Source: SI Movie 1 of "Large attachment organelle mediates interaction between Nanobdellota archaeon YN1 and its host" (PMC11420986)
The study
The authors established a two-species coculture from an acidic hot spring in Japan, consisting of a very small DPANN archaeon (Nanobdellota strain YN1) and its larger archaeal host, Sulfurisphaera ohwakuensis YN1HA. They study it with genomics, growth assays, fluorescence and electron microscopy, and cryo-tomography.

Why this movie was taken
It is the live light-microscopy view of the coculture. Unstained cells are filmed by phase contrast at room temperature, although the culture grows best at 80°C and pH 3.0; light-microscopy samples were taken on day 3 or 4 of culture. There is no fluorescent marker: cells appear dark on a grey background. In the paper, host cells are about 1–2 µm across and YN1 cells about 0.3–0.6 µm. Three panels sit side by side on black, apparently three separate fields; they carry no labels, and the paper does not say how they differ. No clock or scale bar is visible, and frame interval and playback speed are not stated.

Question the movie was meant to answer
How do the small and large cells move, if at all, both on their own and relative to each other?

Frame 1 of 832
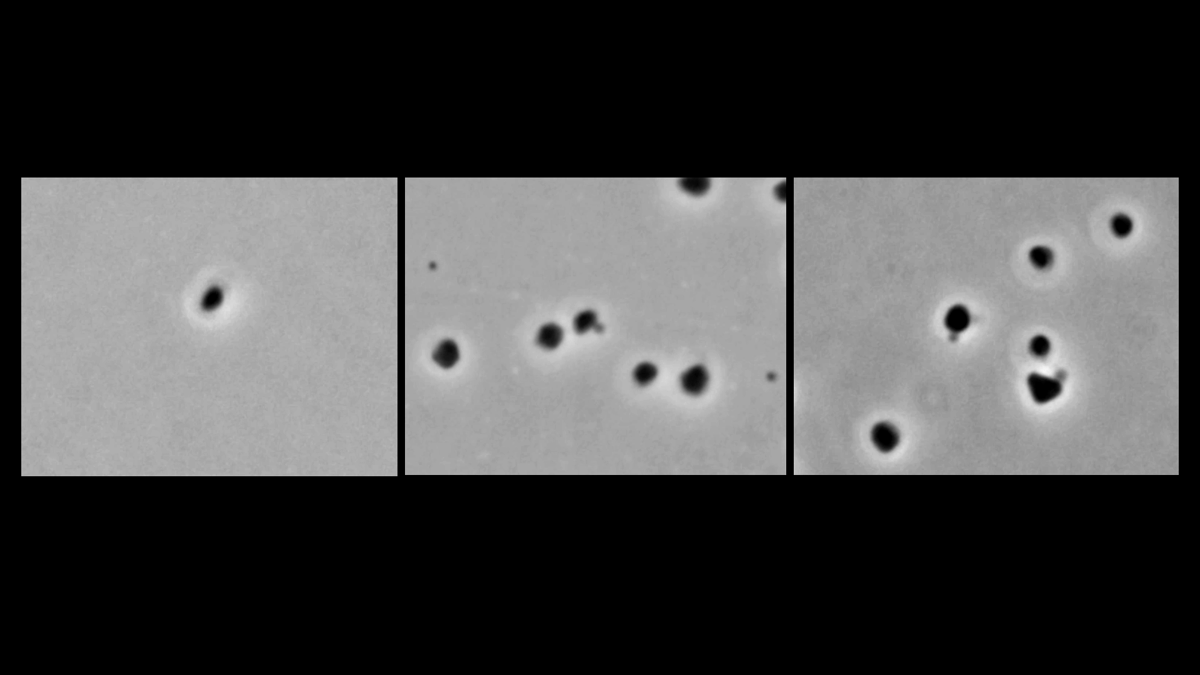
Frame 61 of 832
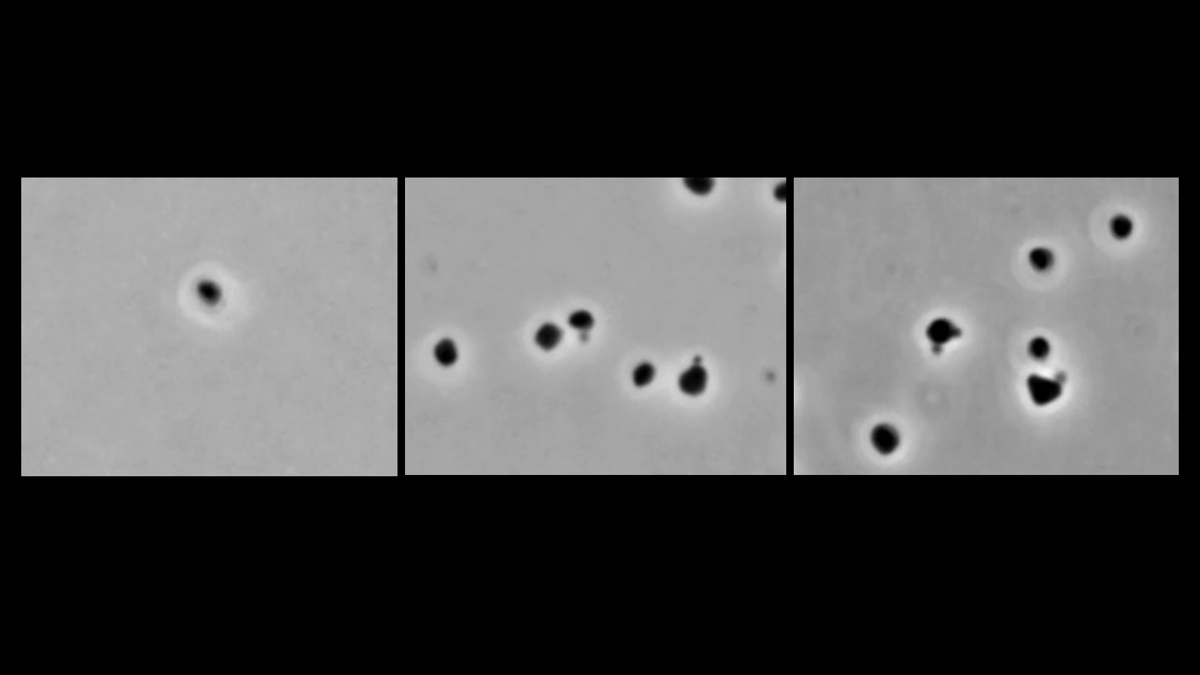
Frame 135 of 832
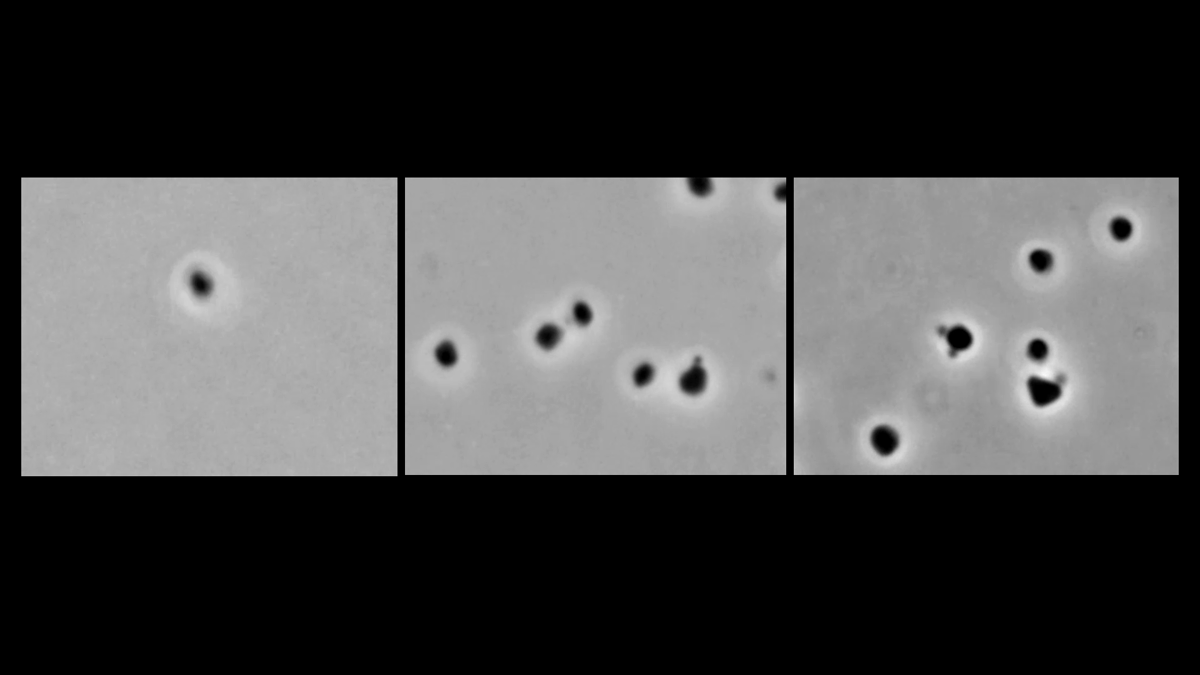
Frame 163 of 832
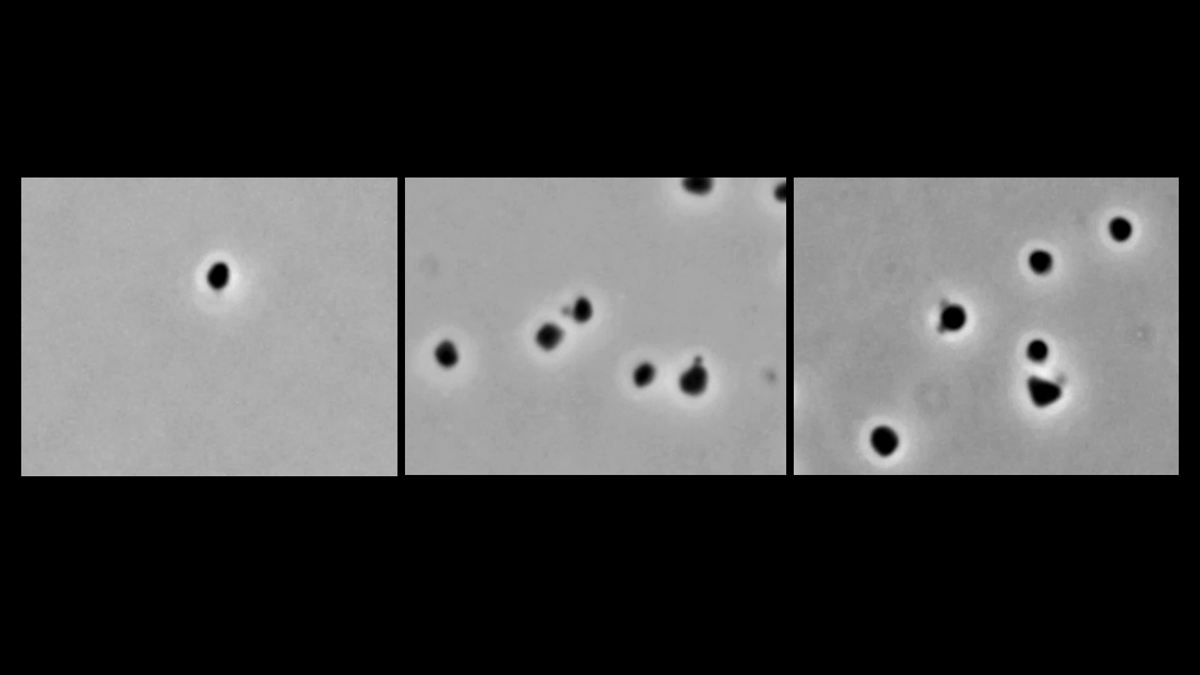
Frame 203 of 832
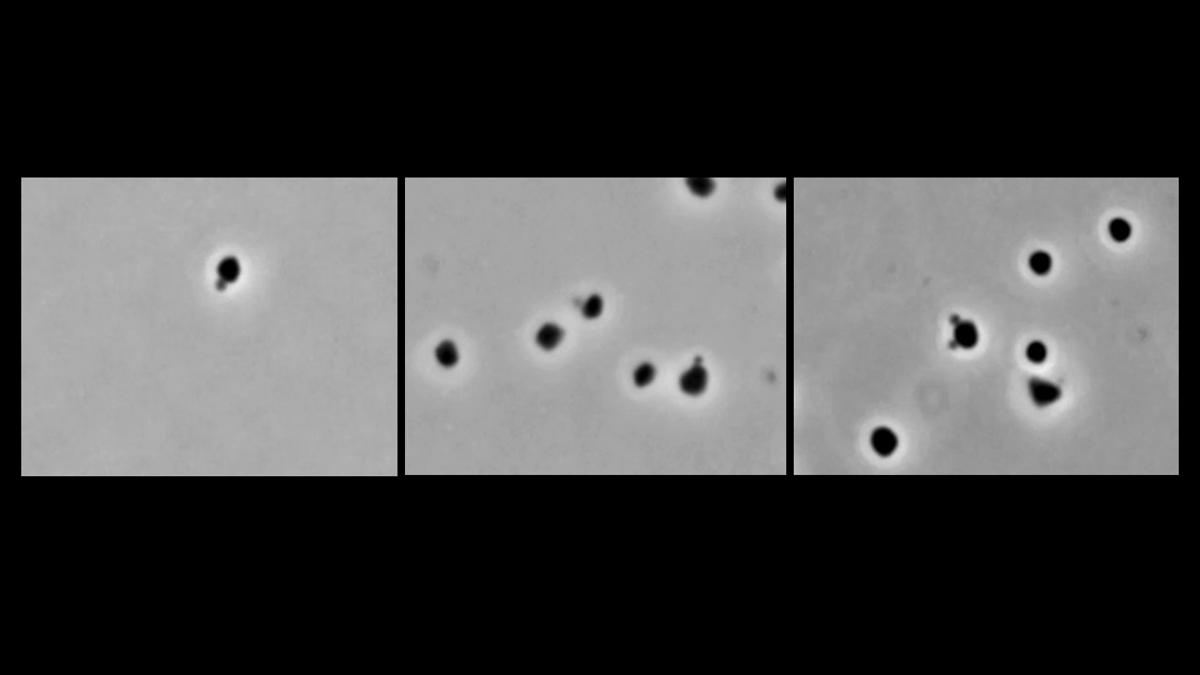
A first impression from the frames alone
The mobile host travels around its stationary neighbour in an arc instead of simply drifting past it. Seen in frames: the mobile host starts on one side of the stuck neighbour (frames 1-61), passes over it (about frames 335-485) and ends on the opposite side (663-831). Eye estimates from the contact sheets give an arc of about 140-150 degrees. The centre-to-centre distance moves in and out but stays within roughly 1.5-2.3 host diameters. The host neither leaves nor presses flat against the neighbour. The notes treated this as a drift past the neighbour with a net shift larger than a random walk predicts. Inference: an invisible flexible link (pilus, archaellum, thread or membrane tube) could hold the pair within a maximum separation, giving free tumbling and wandering along an arc. Established knowledge: Sulfolobales make thin surface filaments, including adhesion and cell-aggregation pili, that phase contrast would not resolve. Alternatives are a chance random-walk path or slow flow bending around an obstacle. The pattern was noticed after the fact in one pair.

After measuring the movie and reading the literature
Drifting cell curves round neighbour; leash untested
In one pair of cells, a loose host swings about 140 degrees around a stuck neighbour without touching it or leaving, but ordinary jostling often keeps to such distances and the recording is too short to tell a slack leash from none.

The question is whether a mobile host carrying a DPANN partner is held on an unseen leash by a stuck neighbouring host, because it moves around that neighbour in an arc.

Two needed tests are missing or negative. A slack leash cannot be told from free wandering in a record this short: simulated limits at 60 pixels are detected in only about one run in ten. And no reliable flow tracer exists; the one other loose cell, cut by the frame edge, does not share the motion.

The motion itself is real in the 1 of 1 pair available. Both cells were tracked in all 416 decoded frames. The neighbour stays put while the bearing turns 142 degrees at separations of 33 to 60 pixels, or 1.4 to 2.5 neighbour diameters. Splices, drift and focus do not account for it, and a gap remains at closest approach. Neither of the 2 other mobile hosts makes such an arc around any imagined centre.

The bounded distance is not in itself remarkable. Free diffusion beside an obstacle stays within the observed maximum in 23 to 33% of runs and gives as narrow a range in 7 to 15%. The inward turns at large separation match those of free walks that happen to stay close. A stiff elastic link would probably have shown up and did not; a slack one would not.

The one-way sweep is unusual, at 0.1 to 0.4% of unbiased walks, but a tether alone produces it no more often. It amounts to one long sideways displacement (P 0.01 to 0.03 for this cell), picked out by eye from three mobile cells. Whether chance, flow or activity caused it is untested.

The DPANN partner tends to face the neighbour when the cells are far apart, which looked like an anchor, but the same correlation appears for an unrelated cell and for empty points.

The source paper uses the movie to say that YN1 sits still on an oscillating host; no arc or host-host link appears in the text read or in Figures 1 to 4, and the supplementary figure images could not be opened. Its SEM shows strands among hosts. The nearest work opened describes possibly tethered S. acidocaldarius tracks on a surface; threads of several microns exist there. A leash is therefore possible, not shown.

Verdict: a genuine path in one pair, most simply Brownian wandering past an obstacle. A longer recording, gentle flow or labelled filaments would decide it.

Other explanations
(1) Slack flexible tether (thread, pilus, archaellum, membrane strand), about 20%. For: the path never passes 60 px; radial MSD levels off while tangential MSD grows; SEM Fig 2C shows strands among coculture cells; two-sided confinement plus the sweep is rare in every model but least rare with tangential bias plus tether (joint 0.002 against 0.0004; limits taken from the data). Against: a tether alone yields the sweep in only 0.1-0.2% of runs, so it also needs a bias; no cutoff beyond chance; no strand in an average of 81 aligned frames, though phase contrast would not resolve one. (2) Flow bending past the neighbour: not counted separately, a possible source of the bias; constant drift fits no better than plain Brownian motion (AIC 1502.3 against 1502.9) and the edge cell does not follow. (3) Active crawling, swimming or pilus pulling, about 10%. For: tangential bias 0.27 px per stored frame (t 3.6, post hoc; AIC 1495.6). Against: room temperature against 80 C growth; step autocorrelation 0.08. (4) Tracking, focus or splice artefact, below 3%. (5) Repulsive coat: not needed; 21-23% of unbiased free walks never come closer than 33.4 px with contact at 23-26 px, although only 2% do under constant leftward drift.

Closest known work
Nearest, opened in passages: PMC11178785, S. acidocaldarius tracks with diffusive and subdiffusive, 'possibly tethered' cells on a surface and retractile adhesion pili. Same: relative in the same order, MSD logic. Differs: tether to a surface, not to another cell; many tracked cells. What is left as new is only the descriptive case of one host circling another. PMC9715654 (opened passages): 5 nm threads up to several microns that form cables and might connect neighbours; structural, function untested. PMC11329633 (opened passages): DPANN-host nanotubes, envelopes 11-16 nm apart; not host-host. PMC11104419 (opened passages): free Nanobdella swim; concerns DPANN, not host. Seen only as search abstracts: PMC7064770 (Ups pili and aggregation), PMC5491521 (confined Brownian motion of bacteria tethered to glass), PMC7838353 (Haloferax cell bridges).

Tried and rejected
(a) My first verdict, 'tether not supported', was softened after a power test: slack limits at 60 px are detected in 8-11% of runs, at 52 px in 15-21%; only stiff springs would have been seen reliably. (b) Partner orientation: the small cell faces the neighbour more at large separation (resultant 0.32 at 33-40 px, 0.87 at 55-60 px). Independent rotation gives P 0.08 for the correlation, 0.02 for facing beyond 52 px, 0.002-0.005 jointly. Set aside as non-specific: correlation 0.40 for the neighbour, 0.47 for unrelated cell C, 0.5-0.57 for many empty points; the partner was poorly seen in 34 frames. (c) Partner as anchor point: its distance to the neighbour varies more (SD 8.4) than the host centre's (6.2), though less than most random rotations give (P 0.06). (d) Strand in aligned average: none seen, insensitive. (e) Edge cell as flow tracer: failed in checks, usable in 290 of 416 frames in a check, does not support uniform flow. (f) Virtual centres: 61% of random tracks satisfy the distance limits around some centre, 1% also sweep at least 140 deg.

